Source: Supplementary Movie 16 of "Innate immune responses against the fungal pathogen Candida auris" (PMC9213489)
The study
The authors compare how the innate immune system responds to two yeast species, Candida auris and Candida albicans, in cultured cells and in mice. Part of the work films live yeasts together with macrophages or neutrophils from mice and humans.

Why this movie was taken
It is the C. albicans member of a pair with mouse neutrophils; a separate movie shows C. auris. Live C. albicans (wild-type strain SC5314) was mixed with neutrophils isolated from mouse bone marrow, about one yeast per neutrophil, immediately before imaging. Single greyscale transmitted-light view; no fluorescent marker is described and no cells are labelled in the frames. One image per minute for about 1 h (60 frames); the printed clock runs from 00:00 to 00:59, read here as hours:minutes. Scale bar 10 µm. The species is known from the caption list, not from a label in the frames.

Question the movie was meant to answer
How do mouse neutrophils and C. albicans cells behave towards each other during the first hour together, and how often, if at all, are yeasts taken up?

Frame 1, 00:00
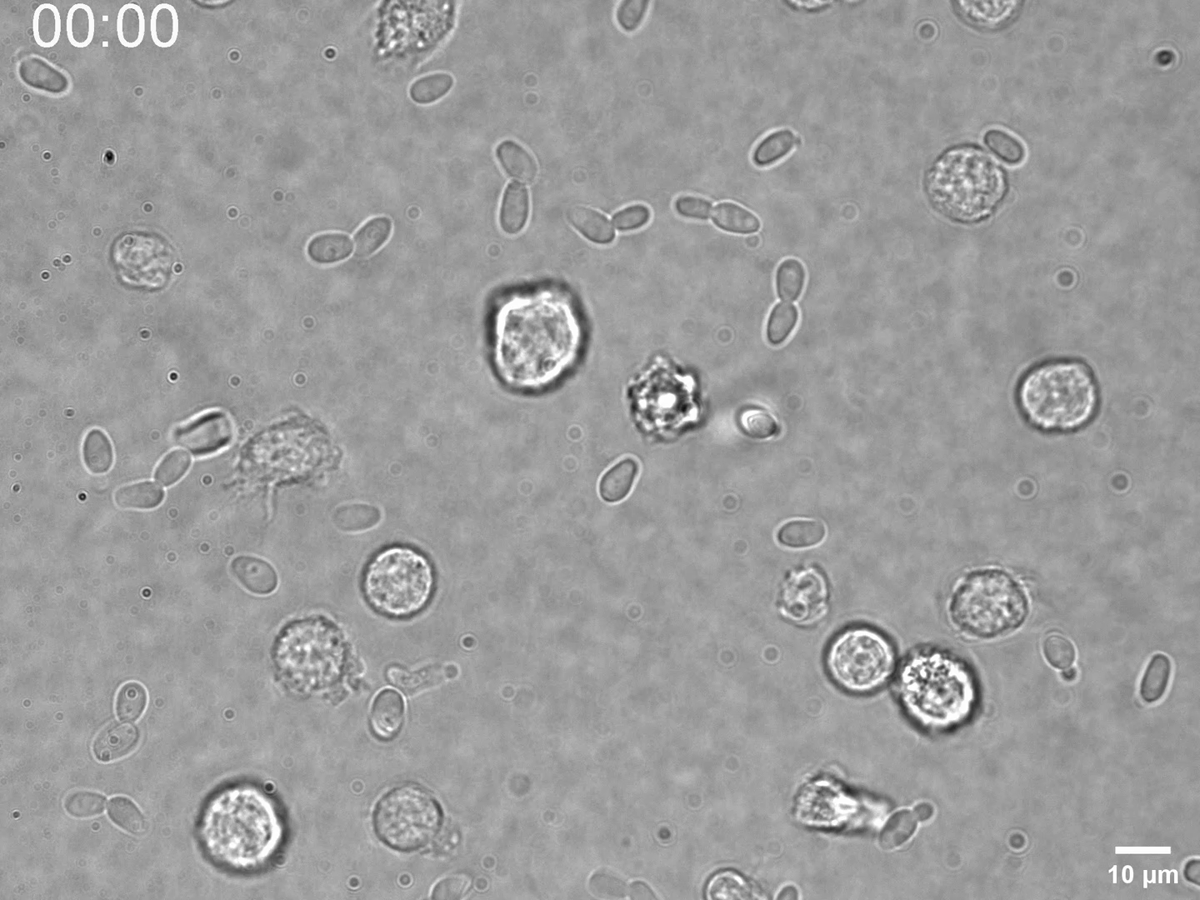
Two cell populations have just been mixed: neutrophils, which hunt and kill microbes, and yeasts listed as *C. albicans*, a species that can switch to hyphal growth. Neutrophils normally sense fungal products and opsonins, polarise with an actin-rich front, crawl to the target, and bind it through receptors such as Dectin-1 and complement receptor 3. Actin then drives membrane around the yeast to form a phagosome, where oxidants and granule contents attack it. At mammalian temperature and in serum, *C. albicans* often answers with germ tubes, which are harder to engulf. The movie tests how quickly contact leads to uptake, and whether it does so at all. Because the species comes from the caption alone, the yeasts' own growth form is the only check on it here.

At this point most leukocytes are still round and granular, so probably unpolarised or barely settled. A few are already active: one is spread with ruffled edges and trailing processes beside a yeast cluster, and an elongated one has its narrow end against a budding yeast. Another, still round, touches a yeast at its rim. The leukocytes vary in size, and several exceed 13 µm, large for mouse neutrophils, so the marrow preparation may include other or immature cells. The fungi are ovoid single cells or mother–bud pairs, showing yeast-form growth without clear germ tubes. Nearly all lie free, and I see no unambiguous ingestion.

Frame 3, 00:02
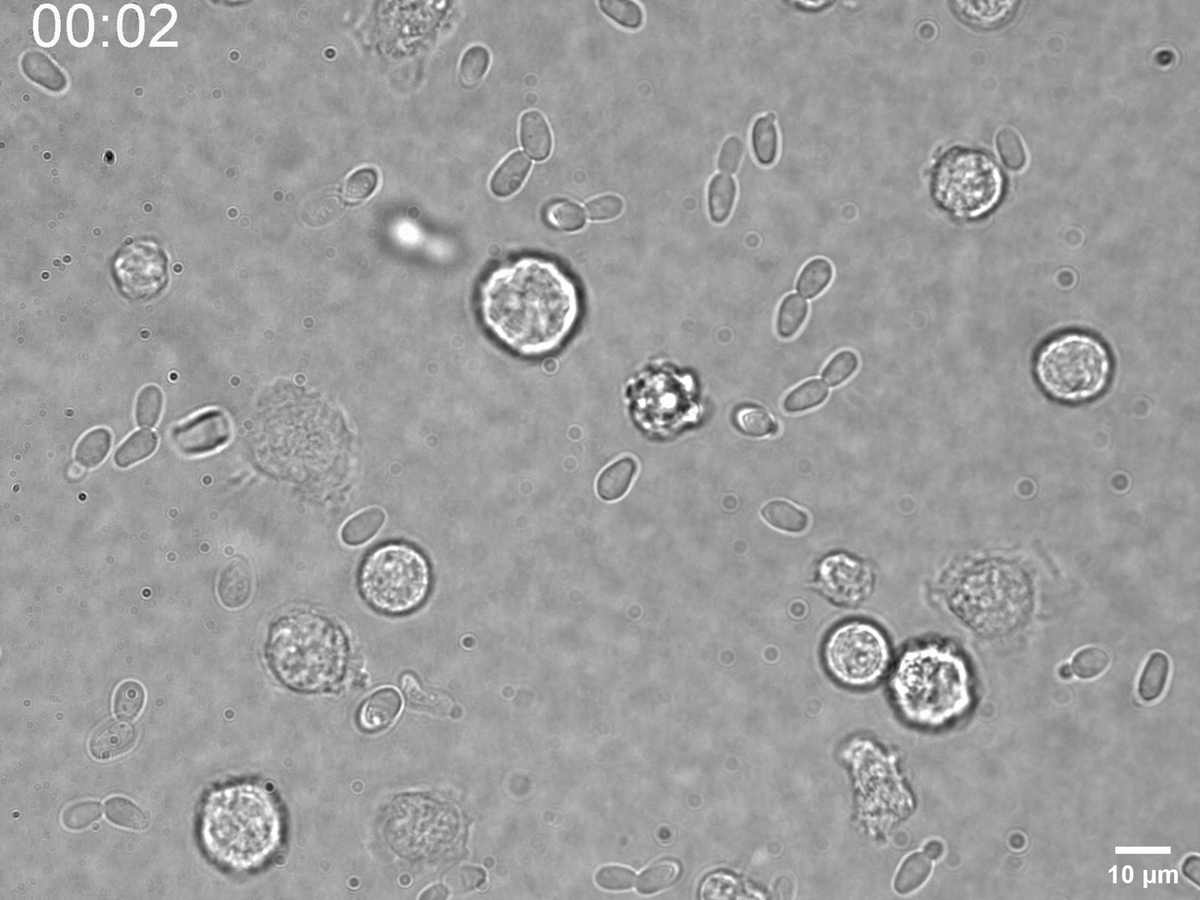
Several leukocytes are settling and spreading on the substrate, the step that gives them traction to crawl, but none has captured a yeast. The active cell beside the yeast cluster has flattened into a broad, thin sheet about 20 µm across. Two others, one near the touching pair of round cells and one at the lower margin, have also broadened and lost contrast, the former with a ruffled fringe. Integrin adhesion and actin-driven protrusion probably power this; neighbouring cells remain sharp, so a focus shift alone is unlikely.

The elongated leukocyte that touched a budding yeast rounded up within a minute, then lengthened along a different axis, while the yeast came away free. That contact was brief and did not become a phagocytic cup. The yeast at the rim of the upper round cell stays beside it, also without visible engulfment. Free yeasts pivot and shift, probably by drift, since *C. albicans* yeasts are non-motile; they show no clear germ tubes.

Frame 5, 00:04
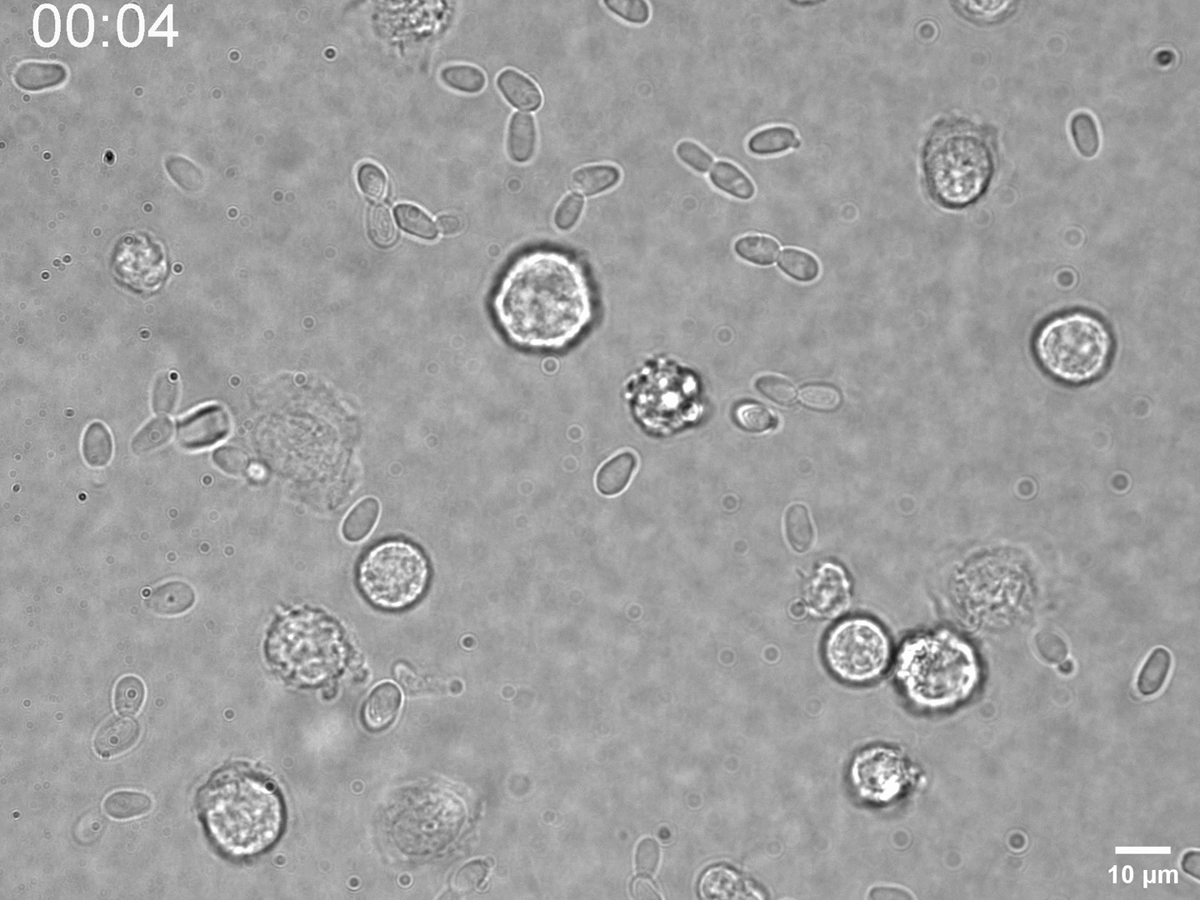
The leukocytes keep meeting yeasts without holding on to them. The motile cell at the lower right again touched a budding yeast with its narrow end at 00:03, while its body was contracting. By 00:04 it had rounded up with a small protrusion on one side and no recognisable yeast inside. The yeast now at the frame edge below is probably the same one, released. The upper-right leukocyte has also lost its neighbour, so that contact was probably weak or only incidental. That cell now has a ruffled skirt, and the large lower-left cell is starting to ruffle at its upper edge. Actin-driven spreading can therefore proceed without capture.

Yeasts also arrive passively. One sank into focus against the broad, flattened leukocyte, and a budding pair settled beside other yeasts. The flattened cell shows no cup around its new neighbour; firm binding may need more time or stronger receptor or opsonin engagement. No germ tubes are clear.

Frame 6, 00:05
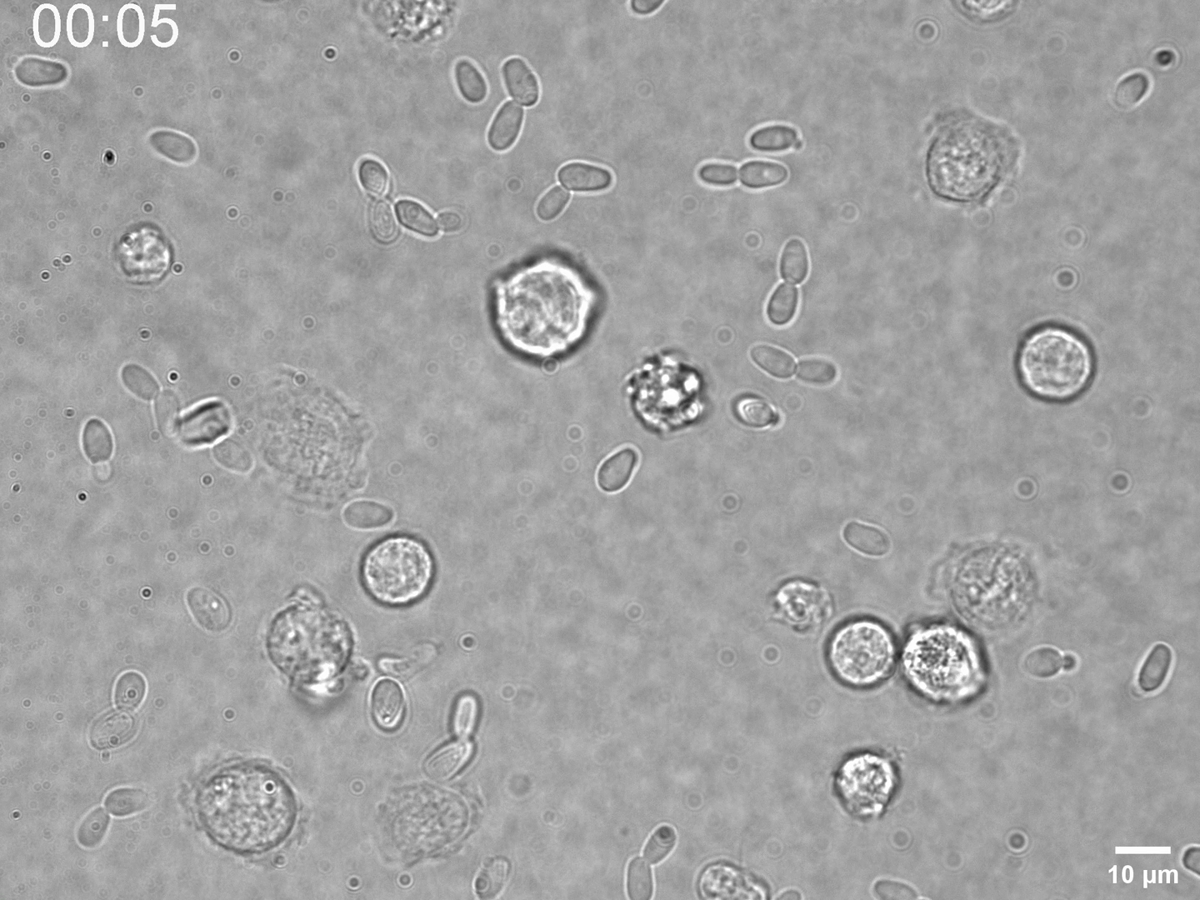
More leukocytes are moving from settling to spreading, still without catching a yeast. The large lower-left cell has lost its steep rim within a minute and put out a thin skirt all round, so its spreading is probably driven by adhesion to the substrate rather than by a yeast target. The upper-right cell's skirt has widened, and the largest central cell has become angular, perhaps starting to spread.

The small leukocyte above the touching pair has come about 6 µm away from its round neighbour, after smaller shifts in the minutes before. It stays rounded, without a clear front or tail, so it may be crawling or simply loose enough to be jostled. Nothing is being taken up beneath it: the ring-like spot there keeps its place in the view while all the cells drift, so it is dust rather than a particle.

The yeast between the flattened cell and the round cell below it has swung round, arguing against firm binding. A budding pair has arrived beside the lower spread cell, probably by sinking or drift. Germ tubes remain absent.

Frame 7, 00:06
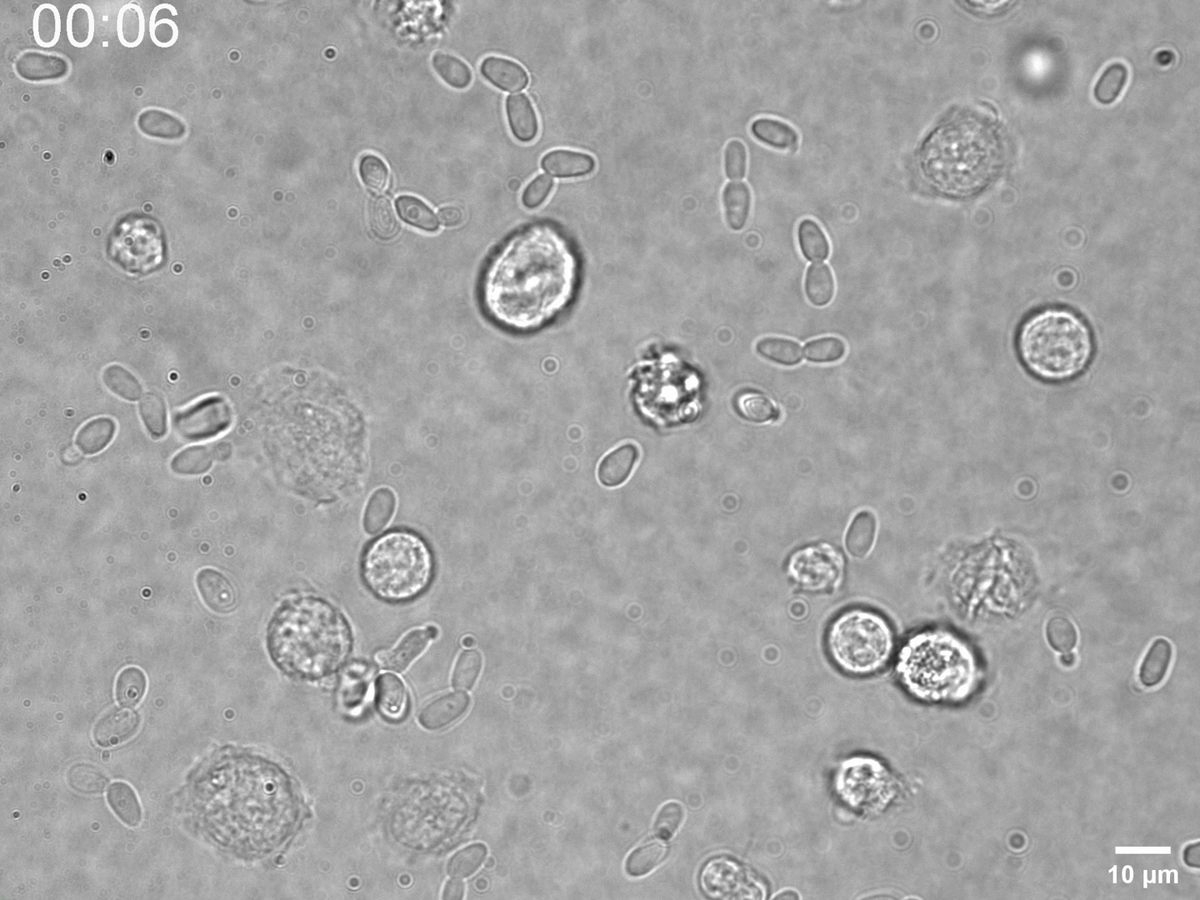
The small leukocyte above the touching pair keeps changing place, but whether it is crawling is uncertain. It has moved about 6 µm in this minute, a plausible amoeboid speed for a neutrophil. Yet it stays rounded, and the unpolarised round leukocyte at the right also shifts by up to 6 µm in a minute, so passive jostling of a loosely attached cell would explain it too. I call it the small crawler only to follow it. It has reached the edge of a yeast that has been its neighbour since the start and has now swung round to lie alongside. The yeast's outline remains complete outside the cell, so this is apposition, not ingestion.

Other leukocytes are changing shape. The lower-left one has flattened further, the large central one has become oval and shifted toward a budding yeast, and the spread cell above the pair has developed coarse ridges, probably ruffles or folds from cortical contraction. Beside the left-hand granular cell, a narrow refractile body now abuts a yeast. It was a blur at that cell's edge a minute earlier, so it has probably sunk in from above rather than been pushed out by the cell; an upright yeast or an edge-on disc-shaped cell would fit.

Most yeasts still pivot freely, without clear germ tubes.

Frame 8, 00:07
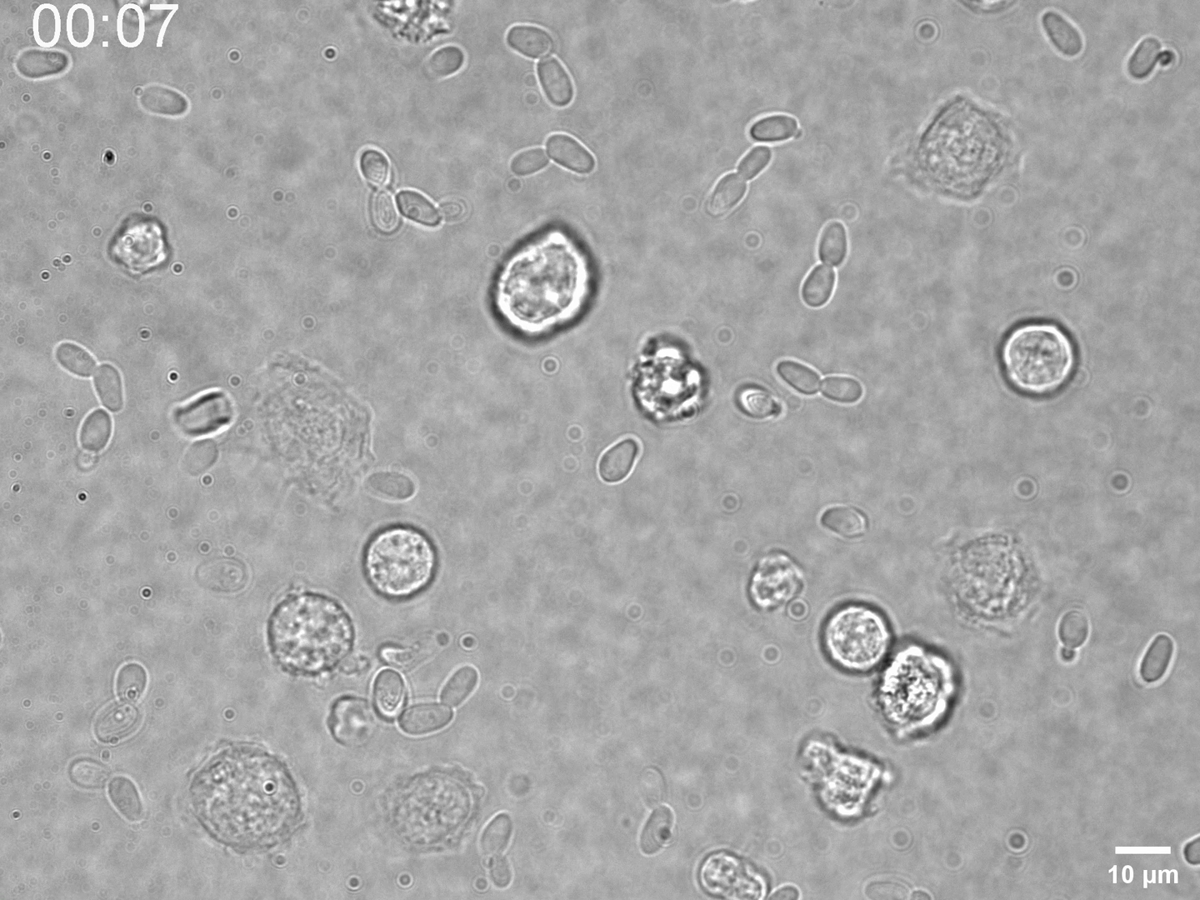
More leukocytes are changing shape, but contact still does not lead to capture. The small crawler has moved about 8 µm, away from the yeast it had reached at 00:06; that yeast has swung round and lies intact and free, so the meeting was not firm binding. The lower-right cell has gone from rounded to elongated with a broad, lobed end, probably an actin-driven front, and the darker member of the touching pair has turned from round to irregular. The large central cell has become pointed without seizing a yeast.

The coarse ridges on the spread cell have smoothed out, so they were transient folds or ruffles. The refractile body beside the left-hand granular cell, narrow a minute ago, now shows a round, pale face about 8 µm across against the same yeast. Turning from narrow to round suggests a disc seen first edge-on, perhaps an erythrocyte left in the marrow preparation, though a small leukocyte is possible. No cup is clear.

A yeast pair has drifted off the cluster beside the flattened cell, and germ tubes remain absent.

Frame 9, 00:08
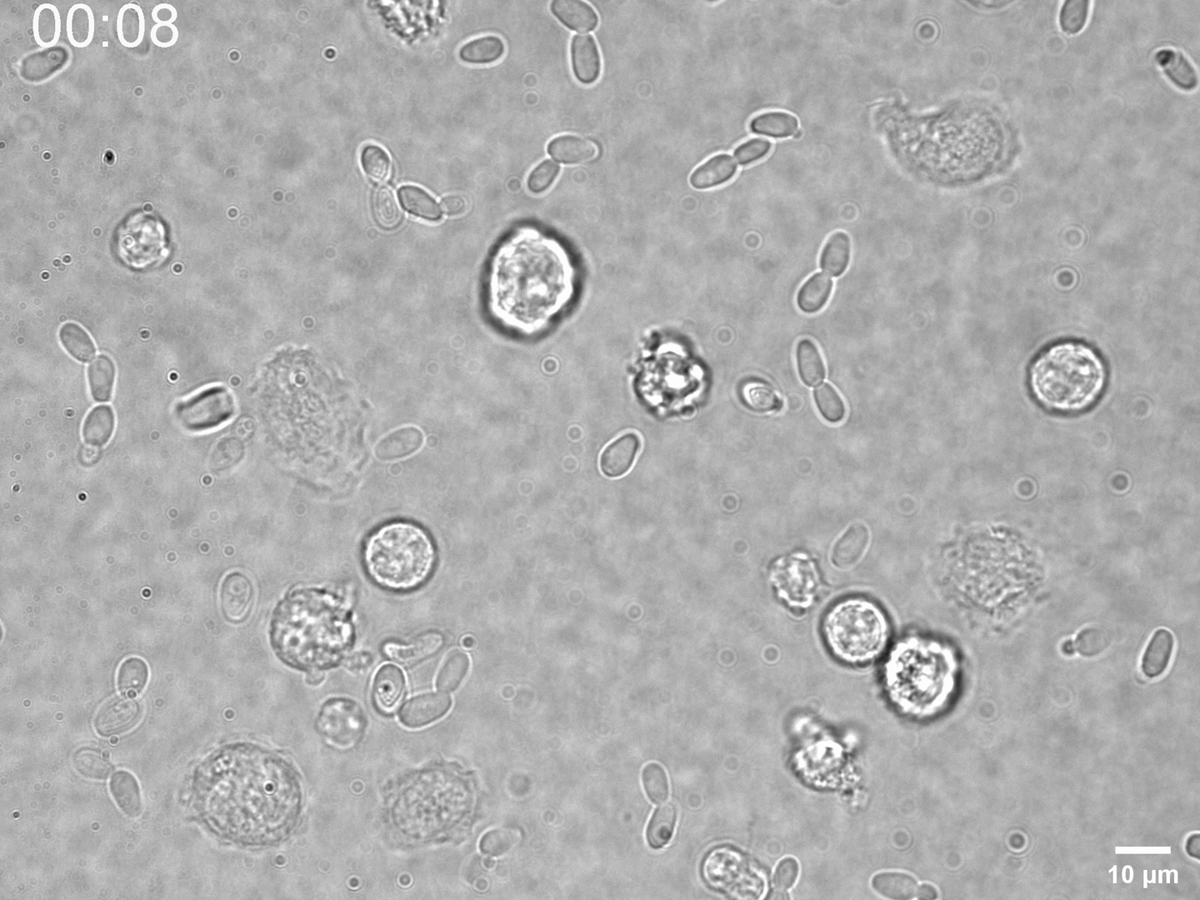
The leukocytes are now polarising, and still no yeast is captured. The upper-right spread cell has drawn its even skirt into an elongated body with an extension at one end, a shape that suggests a leading edge and possible crawling, though it has barely moved. The left-hand granular cell has lost its smooth outline and put out small protrusions, so it too is probably becoming active. The lower-right cell has pulled its lobed front back into a compact body with knobs, and the darker member of the touching pair has rounded again, so these protrusions are short-lived.

The small crawler has moved back 3–4 µm toward its neighbours while staying round, a to-and-fro that fits jostling as well as crawling. It is nearer a yeast but has not enclosed it. The pale disc-like body that abutted a yeast now lies apart, so that contact was not firm. Its rim is scalloped and it lacks the dense granules of the leukocytes, which favours a crenated erythrocyte. Free yeasts still pivot, without clear germ tubes.

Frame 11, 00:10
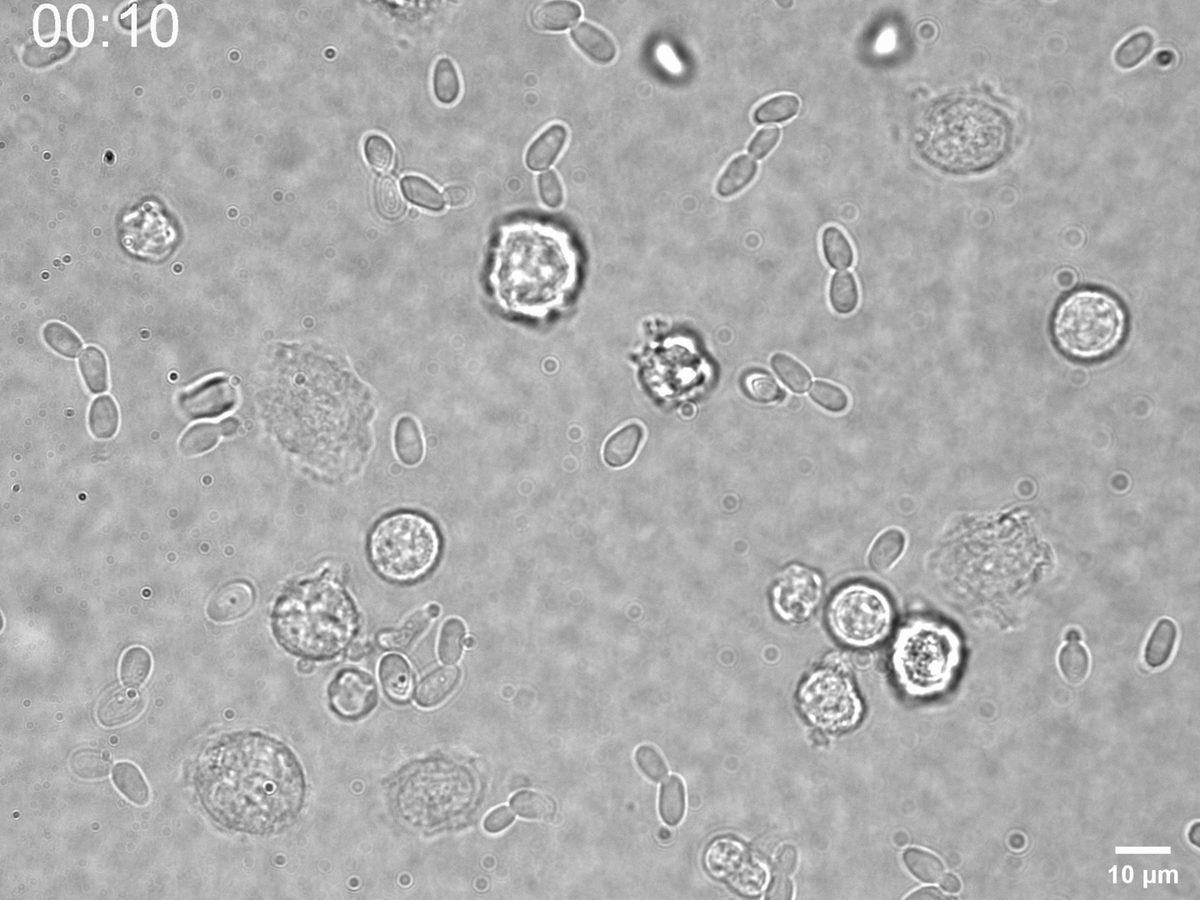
The lower-right leukocyte has turned its short-lived protrusions into directed crawling: it has advanced about 10 µm in two minutes toward the touching pair, broad end first and with a small knob trailing like a uropod. Actin polymerisation at the front and myosin contraction at the rear probably drive this. No yeast lies directly ahead, so the cell may be wandering or following a signal from other leukocytes; one track cannot tell.

The upper-right cell's extension swelled into a lobe at 00:09 and was gone by 00:10, leaving a rounded body with a skirt, so the polarity I suggested at 00:08 did not last. The large granular cell beside the yeast cluster likewise extended and retracted projections. The pale disc-like body below it has drifted about 4 µm and now lies against a clustered yeast, both outlines complete; it shows no protrusions, so this is probably passive.

Two bright, defocused bodies near the top are probably yeasts settling. I see no definite uptake or germ tubes.

